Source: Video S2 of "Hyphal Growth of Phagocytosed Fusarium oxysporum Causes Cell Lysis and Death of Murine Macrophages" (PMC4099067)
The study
The authors put germlings of the filamentous fungus Fusarium oxysporum (f. sp. lycopersici wild-type strain 4287) together with cells of the mouse macrophage line J774.1 and use live video microscopy with image analysis to study how the two interact.

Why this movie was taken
It is a representative close-up of the co-culture assay, a small field with wild-type fungus and no drug treatment. Microconidia were germinated for 8 h, labelled on the outside with FITC (green) and added at about 3 fungal cells per macrophage. Macrophages were loaded with LysoTracker Red (red), used as a phagosome dye. The authors take a diminished FITC signal as a sign that a fungal cell is inside a macrophage. The colours are overlaid on a grey image of the cells. Single panel, 37 °C, one image per minute for about 6 h; the printed clock runs from 0 to 358 min. No scale bar is visible in the two frames seen.

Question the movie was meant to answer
How do macrophages and fungal germlings behave towards each other over 6 h, and what becomes of each?

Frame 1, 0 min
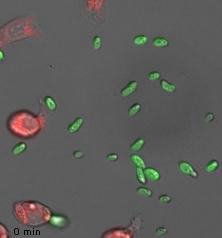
Two organisms with opposite programmes have just been put together. *Fusarium oxysporum* germlings grow only at their tips, adding new wall as they extend, while J774.1 macrophages crawl, grip particles through surface receptors and enclose them in actin-driven phagosomes, which normally fuse with lysosomes and acidify. LysoTracker collects in acidic compartments, so it reports the macrophages' lysosomes and maturing phagosomes. FITC sits on the fungal wall present at labelling, so wall made later should be unlabelled. The experiment asks whether engulfment outpaces growth, and whether an ingested fungus dies or grows on.

At 0 min the fungus is almost entirely free: about twenty FITC-labelled cells, mostly short ovals or rods, lie scattered between macrophages at the field's edges. Despite 8 h of germination, few show an obvious germ tube; one has a narrow, weakly labelled projection at one pole, probably a new tip. A few cells are already dim while lying in the open, so low FITC alone does not prove uptake here.

The macrophages are either rounded or spread, with LysoTracker signal throughout the cell body. One already touches a fungal cell, which is still bright and so probably outside or only being bound. Another extends a ruffled protrusion near a germling, but a single frame cannot show whether it is pursuing it.

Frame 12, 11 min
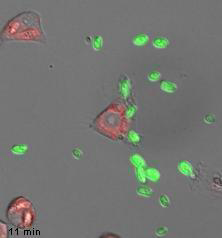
Phagocytosis is clearly outpacing fungal growth, and at least three macrophages are feeding at once. The central macrophage, whose protrusion lay near a germling at 0 min, was indeed closing on it: the cell overlaps that germling by 2 min and its FITC is gone by 4. It binds a second germling at about 4 min, and this loses FITC by 7. It then crawls onward, spreading thin membrane extensions around three more, which are pulled and turned but remain bright, so uptake is probably incomplete. A smaller germling it touches at 9–10 min is gone by 11, probably ingested.

The lower-left macrophage shows the sequence best. Its bound germling moves inside by 2 min, and by 3 min a rod-shaped LysoTracker-bright compartment replaces the FITC signal. Fluorescein dims in acid, so rapid phagosome acidification probably explains much of this loss; it does not show that the fungus is dead.

The upper-left macrophage has probably taken the germling at the field's edge, since LysoTracker-bright rods appear in it by 8 min. Another macrophage, arriving at the right edge, probably took the germling there by 10. Distant germlings show no clear elongation, and their general brightening probably reflects imaging.

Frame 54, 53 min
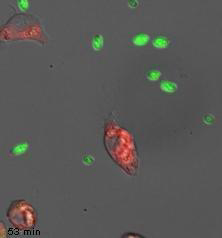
The central macrophage feeds in two bouts separated by a pause, taking up several germlings without visible damage. By 14 min the three it was gripping are gone, and it soon rounds up, so uptake was indeed still incomplete at 11 min. It stays put until about 30 min, when it sends a thin protrusion toward the cluster below. The protrusion reaches and turns the cluster by 35, its membrane wraps the still-bright germlings by 40, and their FITC is lost by 43. Its leading tip then takes a last dim one, gone by 47. The pause may reflect actin and membrane recovery, and directed reach may mean the macrophage senses fungal cues, though chance contact is possible.

Bright LysoTracker patches now fill its body, consistent with acidified phagosomes; the surge from 16 min occurs in all macrophages and the background, so it is at least partly imaging. Other macrophages feed too: the right-hand one probably took its contacted germling by 16 min before leaving, and one entering from below takes a dim cell at 36–39.

The lower-left macrophage keeps its rod-shaped compartment, with no hypha emerging. Free germlings show no clear elongation, so they survive mainly by not being reached. A new bright germling drifts in beside the upper-left macrophage from 51 min.

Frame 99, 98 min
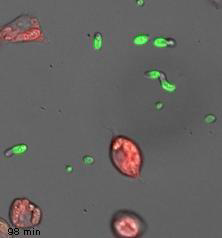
Germlings that escaped capture have now switched to visible polar growth while feeding slows. Four of the bright free cells push out narrow germ tubes: the lower of the close pair and the right-hand upper germling show one by 60 min, and the left-hand one by 65. The tubes lack FITC while the cell bodies keep it, supporting the expectation that wall added at the tip is unlabelled. One tube reaches its neighbour, which also has a tip at its far pole; *Fusarium oxysporum* germlings can fuse, though fusion failed in rich liquid medium in other work (PMC5937734), so this may be simple contact.

The upper-left macrophage catches the germling that drifted in: it touches by 56 min, lies over the cell by 58, and its FITC is gone by 60. The central macrophage rounds up and barely moves, ignoring cells nearby, perhaps while processing its load.

In the lower-left macrophage, one lobe gains FITC for a single minute at 74 while LysoTracker weakens there, then both revert. One phagosome may briefly have lost acidity, although a faint, one-frame change is weak evidence. The cell then becomes lobed around rod-like contents, but no hypha emerges. Two small dim cells settle from suspension; the first is still out of focus at 55 min.

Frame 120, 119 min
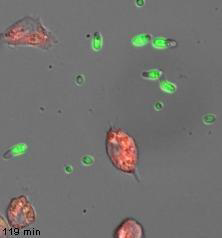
The macrophages are probing but not feeding: none visibly takes up a free fungal cell in this interval. The central macrophage ends its rest by pushing a lacy, ruffled membrane forward at 102–105 min, shifting slightly toward it, then withdrawing by 108. The lower-left macrophage spreads a similar fine ruffle at 103–106. Neither touches a fungus, so this looks like actin-driven exploration that failed to find a stable hold. The central cell later keeps fine spikes at that pole and a thin process at the opposite one, while two dim cells beside it stay untouched. Its dense LysoTracker signal persists, so its acidic compartments remain intact.

The fungi gain little. The left-hand germ tube lengthens slightly, and the bright germling that lacked a tube now shows a small unlabelled cap, probably a new tip. The close pair's connecting tube is no longer clear, probably through refocusing, so fusion remains unsupported.

A dim, tubeless cell enters from beyond the left edge at 113 min and travels steadily past the upper-left macrophage toward the close pair. It is carried by the medium, since it passes within reach of that macrophage without being gripped. No hypha emerges from the lower-left macrophage.

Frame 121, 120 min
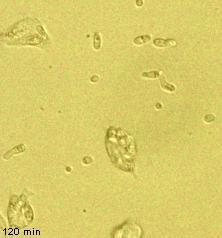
No biological change can be read from the sudden loss of both labels in one minute: this frame is transmitted light only, so FITC and LysoTracker are not displayed, and neither uptake nor loss of acidity is implied. The cells hold their positions and outlines.

The unmasked view instead shows what the macrophages carry. The upper-left macrophage contains at least two elongated, sharply edged bodies, and the lower-left one an oval body, all about the size of the free germlings. The central macrophage is crowded with elongated and rounded profiles, consistent with its several meals. These are probably intact fungal cells in phagosomes, suggesting their walls resist digestion for an hour or more, though vacuoles could look similar and viability is unknown. No hypha crosses a macrophage membrane.

Among free fungi, the lower germling of the close pair again shows its tube reaching its neighbour's pole, so it had been obscured at 119 min, not lost. Fusion remains unproven.

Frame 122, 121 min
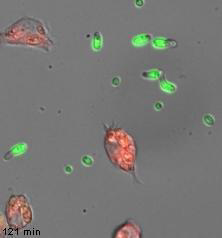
The return of both labels shows that the interaction was not interrupted: the macrophages' compartments are still acidic and the free fungi still carry FITC, so the loss at 120 min was indeed only in the display. In the central macrophage, LysoTracker fills the crowded profiles but spares one pale area, probably the nucleus. The elongated bodies in the upper-left and lower-left macrophages lie in LysoTracker-positive surroundings without clear FITC, which supports the view that they are ingested fungi in acidified phagosomes. Whether they are alive remains unknown.

The central macrophage still bears fine spikes at one pole and a long process at the other. The spikes are a little longer than before, so they are probably filopodia being extended or retraction fibres left by the withdrawn ruffle, and they grip no fungus.

All six bright free germlings now have an unlabelled end or tube, including the link within the close pair, consistent with new wall added at tips. The small, weakly labelled round cells show no tubes, and the drifting one is now close to the pair.

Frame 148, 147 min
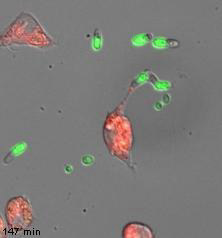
The central macrophage is hunting again, more than 90 min after its last visible meal. Its spiked pole becomes the leading end, so those spikes were more likely filopodia than retraction fibres. It spreads a lacy ruffle by 127 min, then a narrow process whose tip bends toward the close pair by 138 and grips the upper germling's unlabelled tip by 143. The bend suggests sensing of fungal cues, but the first extension was not aimed at the pair, so searching could suffice.

By 147 min the process has tilted the germling toward the macrophage, and the lower germling turns with it. Their link therefore bears force, through adhesion or fusion. The germling keeps its FITC, so it is probably held but not in an acidified phagosome, although LysoTracker-positive material, probably lysosomes, has entered the process.

The drifting dim cell lodges against the lower germling at 124 min and is still loosely attached when the pair is pulled. A macrophage briefly entering at the right edge probably took the dim cell there, gone by 138. Untouched germ tubes lengthen only slightly.

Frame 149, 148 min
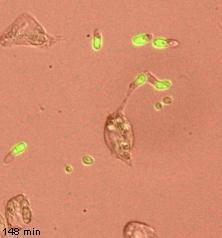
The central macrophage keeps its hold on the upper germling without yet drawing it in. The process stays thin and taut-looking between cell body and fungal tip, and the linked pair has barely moved. The held germling keeps its FITC, so it is still probably bound or only partly wrapped. The even red cast over the whole field is a display change, and LysoTracker cannot be read here, so no loss of acidity is implied.

With that signal no longer masking them, the macrophages' contents are visible again. The lower-left cell holds a sharply edged oval body beside other profiles, the upper-left cell elongated ones, and the central cell crowded rounded bodies reaching its rear. These are probably ingested fungi still structurally intact, since similar bodies were seen at 120 min; whether they live is unknown. No hypha crosses a macrophage membrane.

One small dim cell near the pair has turned, so it is probably loosely attached, and the free germ tubes show no measurable growth.

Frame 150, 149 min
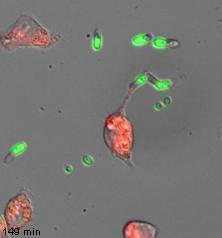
The central macrophage is still holding the germling's tip without drawing it in. Its process joins the same unlabelled tip, and the linked pair has not measurably moved in this minute. LysoTracker signal runs along the process and lies just behind the gripped tip. Lysosomes have probably been carried there, where they could supply membrane to a forming cup or be ready to fuse with a phagosome once it closes. The germling's FITC-labelled body remains bright beyond this point, so at most its new tip is wrapped. The linked partner may make the load too long to enclose quickly, but that is a guess.

LysoTracker's return confirms that its loss at 148 min was only in the display. In the central cell it again fills the crowded contents and spares the pale area, probably the nucleus. The rod-like profiles in the other macrophages lie within LysoTracker-positive regions, and no hypha emerges. Free germ tubes show no measurable growth.

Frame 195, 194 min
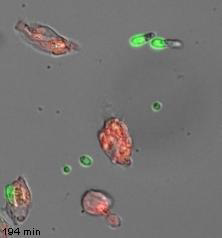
The macrophages have entered a second feeding wave, reducing the six bright free germlings to two. The central macrophage takes the linked pair as one load: both lose FITC together between 150 and 155 min while still outstretched in its process, which then shortens and is withdrawn into the body by 179. FITC loss thus precedes hauling, probably because membrane slid along both and the compartment acidified locally. This weakens my guess that the pair was too long to enclose quickly.

The lower-left macrophage extends a ruffle, grips the left-hand germling by 160 min, and its FITC has largely dimmed by 172. From 176, another body on its opposite flank gains FITC, which rises and falls severalfold between minutes while free germlings stay steady. No free fungus was seen arriving there, so it is probably an earlier meal whose phagosome repeatedly loses and regains acidity. The upper-left macrophage grips its germling by 167, and FITC fades by 186. Visible germ tubes therefore did not prevent uptake.

The dim cell shed from the pair drifts to the right edge, where a macrophage probably takes it at 164–167. The two remaining germlings extend only slightly, and no hypha clearly emerges from a macrophage. A macrophage entering below now carries a rounded, necked lobe, perhaps a bleb.

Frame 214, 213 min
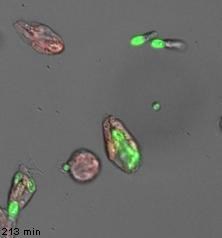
The central macrophage has probably lost acidity in some of its phagosomes, making its hidden meals visible again. FITC first reappears in its contents at 196 min, before any new capture, while free germlings stay equally bright. It then persists, partly diffuse, while LysoTracker weakens only slowly and keeps to the cell's margins. Membrane leakage or failed proton pumping would explain both changes. In *Candida albicans*, growing hyphae tear the phagosome and raise its pH without immediate macrophage lysis (PMC6134096); here, strain from a large fungal load is a guess. This supports acid quenching, rather than FITC destruction, behind the earlier losses. The cell becomes smoother-edged but stays intact, so death is not shown.

In the lower-left macrophage, the flank fungus's fluctuating FITC becomes steadily bright from 198 min, favouring lasting loss of acidity around it. By 207 its unlabelled tube reaches past the macrophage's lower pole, and from 209 the body slides after it, as if leaving. Two weaker FITC-labelled profiles appear inside by 213.

The newcomer withdraws its lobe, spreads a ruffle over the larger dim cell by 200 min, and rounds up as it disappears, probably ingested. It then contacts the smaller one. The two free germlings' tubes lengthen little.

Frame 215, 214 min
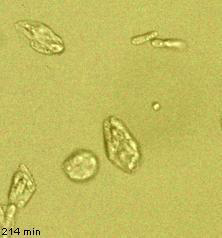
The rounded macrophage has probably just taken in the small fungal cell it was touching. At 213 min that cell sat outside its margin, but now the macrophage's outline bulges around a small bright body of the same size. One-minute wrapping is plausible for so small a target, although membrane lying over or under it could look the same. FITC and LysoTracker are not displayed in this frame, so acidification cannot be judged.

The central macrophage keeps a sharp, continuous border around crowded elongated profiles. Its loss of phagosome acidity has therefore not led to visible lysis, and some ingested fungi probably remain structurally intact.

At the lower-left macrophage's pole, the fungus that has been sliding outward now lies mostly beyond the macrophage's edge, with its tube still pointing away. The macrophage's outline stays closed behind it, so the fungus is probably leaving an intact host. A fungus only partly enclosed on the flank could slip off in the same way. The two weaker profiles remain inside, and the two free germlings show no measurable growth.

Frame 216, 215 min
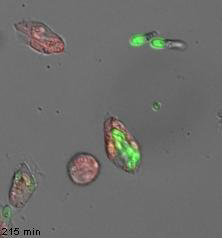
The rounded macrophage has very probably completed its small meal. Its bulge is gone, its border is now a smooth circle, and no fungal cell remains outside where one was touching at 213 min. A pale spot just inside that margin may be the ingested cell; it shows no clear FITC, but the cell was dim beforehand, so acidification cannot be inferred.

The labels' return shows that the central macrophage's altered state persists. FITC now outlines elongated profiles through its middle, while LysoTracker stays at the margins, with one patch of overlap. The upper-left macrophage keeps LysoTracker without FITC, so acidity is failing in individual macrophages, not across the field.

The fungus that left the lower-left macrophage is now separate from it, and that macrophage keeps a closed outline and some LysoTracker. This is probably a non-lytic exit, with the tube emerging first, as described for *Candida albicans* in J774.1 cells (PMC3430864), though release of a partly enclosed fungus is not excluded. A LysoTracker-positive macrophage lies beside it at the field's corner and may have pulled it. Its FITC is already dimmer while free germlings are unchanged, so that neighbour may be starting to enclose it. The two free germlings show no measurable growth.

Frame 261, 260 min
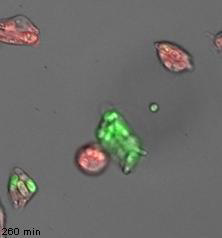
The central macrophage has very probably died, and fungi inside it are growing out. Its acidity loss was partial until 222 min; by 223 LysoTracker has roughly halved and FITC outlines the packed fungi, and by 228 a thin, clear balloon of membrane appears beside the cell. Such ballooning suggests membrane rupture, perhaps from hyphal stretching or inflammatory lysis. By 249 min narrow, unlabelled tips project from its lower end and lengthen to 260, probably new hyphae: the clearest sign yet that ingested fungi survived acidification.

In the lower-left macrophage, fungi lose and regain FITC together within single minutes (off at 234 and 236), then all go dark at 242–249 before brightening again by 255. Steady FITC elsewhere argues against an imaging cause. Phagosomes holding *Candida* hyphae show similar pH flashes, attributed to tears and repair, before irreversible rupture (PMC6134096); repair here is a guess.

The rounded macrophage reaches the central cell by 245 min, spreads against it by 252, then rounds up again, probably having failed to engulf so large a target. A newcomer grips the last two germlings at 242–247 and encloses both by 252; their FITC then largely fades. The corner macrophage takes the expelled fungus, whose FITC vanishes by 218.

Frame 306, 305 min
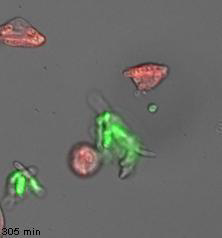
The lower-left macrophage has now very probably died as well, and ingested fungi are growing out of both failed cells. In the lower-left one, LysoTracker falls away at 264–268 min and FITC, until then flickering, becomes lastingly bright by 269. A clear membrane balloon swells from the cell at 268–272 and then fades, matching the central cell's sequence. Its outline breaks up, and unlabelled ends extend from the FITC-marked bodies. In the central cell, the side tip lengthens steadily to 305 min, the lower one less, and a blurred, unlabelled projection grows from the opposite end, probably a hypha above or below focus. This confirms that at least some fungi survived acidified phagosomes.

Tip growth may have torn these cells. In the central one, acidity fell well before tips emerged. In the lower-left one, an unlabelled rod already formed the cell's upper corner while acidity still came and went, so fungal stretching could have come first there.

The rounded macrophage stays in contact but neither engulfs nor stops the hyphae. The upper-left macrophage and the one holding the last two germlings keep their LysoTracker, with no hypha emerging. The latter advances toward the small round cell, pushing out small protrusions, possibly beginning another capture; that cell still shows no germ tube.

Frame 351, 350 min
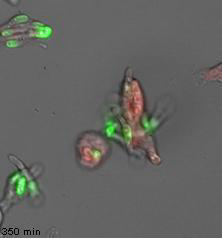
Macrophages now recapture what a dead one released, while a third loses control of its own load. The one holding the last two germlings binds the small round cell at 320 min and has probably ingested it by 324, then reaches the central dead cell by 328. A newcomer arrives on another flank at 322, and together they pull the fungal bundle apart at 329–342, ending joined end to end. FITC-bright bodies in both then dim under LysoTracker-positive cytoplasm by 350, suggesting re-engulfment and acidification, but long unlabelled hyphae still project, so enclosure is incomplete.

The upper-left macrophage fails one phagosome at a time: FITC reappears in two fungi at 327–328 min, in the body at its end at 337 and in a lower one by 346, each already visible inside beforehand. LysoTracker is nearly gone by 350, so the cell may be dying, though no balloon or rupture is seen. The thin process beside it is much narrower than a hypha and is probably a retraction fibre. A bright fungus drifting past at 333–339 does not stop.

The rounded macrophage has detached by 334. At 343, FITC appears inside it with no fungus crossing its margin, so one of its phagosomes probably lost acidity. Unchallenged hyphae from the lower-left dead cell keep lengthening.

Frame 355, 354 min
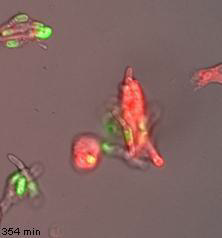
The two macrophages joined at the central dead cell are still hauling its fungi around, but re-engulfment remains incomplete. On the right flank, two FITC-labelled bodies are drawn against the narrow waist between them from 350 to 353 min, and the lower one dims within a LysoTracker-positive area. This fits renewed uptake, though refocusing could add to the dimming. The body along the other flank keeps its FITC and has unlabelled growth at both ends, so it is at most partly wrapped.

A fungus beside it swings on its hypha until its FITC-marked end lies at the rounded macrophage's edge. As that macrophage shifts away, the end follows, suggesting adhesion and renewed contact after detachment.

The LysoTracker surge at 354 min also reddens the background, so it is not new acidification. Even so, the lower-left dead cell shows almost none and the upper-left one little, supporting their failure. Another macrophage pushes a ruffled front in from the right. Hyphae show no measurable growth.

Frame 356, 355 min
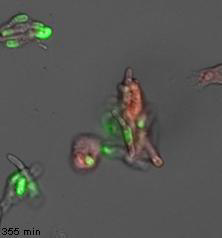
The macrophages still hold the fungal bundle at the central dead cell, with no clear further uptake in this minute. LysoTracker falls across cells and background together, so acidity has not collapsed; the lower setting instead shows where the acid compartments are concentrated. They fill the main body of the upper macrophage, while the rod-like projections at the two far ends carry about a quarter of that signal or less. That is still above background, so these projections are probably fungi or hyphae under a thin sleeve of macrophage rather than bare ones. The lower projection ends at the fungal body whose FITC faded by 350 min, which suits a stretched phagosome in the second macrophage.

On the right flank, the upper fungal body still has clear FITC, so its earlier dimming was partly masking by LysoTracker, and acidification of that one is unproven. The lower body remains dim, consistent with quenching.

In the rounded macrophage, LysoTracker gathers beside the FITC-labelled body, which stays bright: acidic compartments lie close by while its own probably remains neutral. The neighbouring fungus keeps its contact there. The lower-left dead cell shows essentially no LysoTracker, and hyphae show no measurable growth.

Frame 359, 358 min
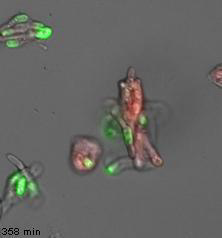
The contest is still unresolved when the movie ends: the surviving macrophages can hold and acidify fungi but have not cleared the ones that grew out. The fungus touching the rounded macrophage slides along its edge and by 358 min swings clear on its hypha, so that adhesion was weak. The FITC-labelled body inside that macrophage stays bright beside LysoTracker-rich material, still without clear acidification.

In the two joined macrophages, the lower right-flank body loses its last FITC while LysoTracker signal strengthens slightly along the rods there, consistent with further wrapping and acidification. The upper body keeps its FITC. A thin, blurred outline on that flank by 357 min could be a spreading membrane sheet, a balloon like the one beside the dying central cell, or simply the hypha that projected there shortly before, now out of focus.

The right-hand macrophage withdraws its ruffled front without touching the bundle. The lower-left and upper-left failed cells do not recover, and the hyphae projecting from the lower-left one show no measurable growth.

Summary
J774.1 macrophages capture *Fusarium oxysporum* germlings quickly, but several later fail with live, growing fungi inside them. Macrophages crawl, grip germlings and enclose them within minutes. LysoTracker-positive compartments then replace the FITC, probably because acid quenches it. Most bright germlings are taken in two waves (0–60 and 143–186 min), and the last two by 252. Fungi left free extend unlabelled germ tubes from about 60 min, so new wall is added at the tips, but this does not prevent capture.

Ingested fungi keep sharp outlines (120 min). In the central macrophage, FITC reappears at 196, LysoTracker drops sharply at 223, a membrane balloon forms by 228 and unlabelled tips project by 249. In the lower-left macrophage, FITC comes and goes from 176, one fungus leaves the still-intact cell at 209–215, and lasting loss of acidity with ballooning follows at 264–272. The upper-left macrophage loses acidity one phagosome at a time from 327. Other macrophages grip the central cell's released fungi and pull them apart (322–350), with some FITC lost again, but at 358 hyphae still project.

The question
Partly answered. Macrophages reach out to germlings and ingest nearly all of them, including linked pairs and those with germ tubes. Ingestion does not reliably kill: some fungi survive acidified compartments and grow out of the central (from 249) and lower-left (from about 269) cells. Two of the original macrophages are very probably lost and a third is failing, while later arrivals survive to 358 and re-engulf some fungi.

The movie has no viability dye, so macrophage death rests on lost LysoTracker, ballooning and broken outlines, and the fate of each fungus is unknown. One small field cannot give rates, and directed attraction is suggested but not shown against chance contact.

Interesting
Phagosome acidity fails in flashes before it is lost for good (176–269 min). In the lower-left macrophage, fungi lose and regain FITC, once for about eight minutes, before it stays on. *Candida albicans* phagosomes show similar pH flashes, attributed to hyphal tearing and repair (PMC6134096). I am fairly sure of the flashes, less of the cause. Ratiometric pH dyes, galectin-3 and propidium iodide would test it.

Fungi pass from one macrophage to another (205–218 and 322–358 min). One fungus slides tube-first out of an intact macrophage and its FITC is lost again at a neighbour. This resembles non-lytic expulsion in *Candida albicans* (PMC3430864), though partial engulfment is possible. Later, macrophages pull apart a dead neighbour's load. Re-engulfment could limit escape or pass growing fungi to new hosts; differently labelled macrophages and outside-only antibody staining would show which.

FITC fades along the linked pair before it is hauled in (150–179 min). Both bodies go dark within five minutes while outstretched, so the cup probably seals and acidifies far from the cell body. Confidence is moderate, since thin membrane is hard to see. Labelled plasma membrane, LAMP1 and actin in 3D would show when it seals.

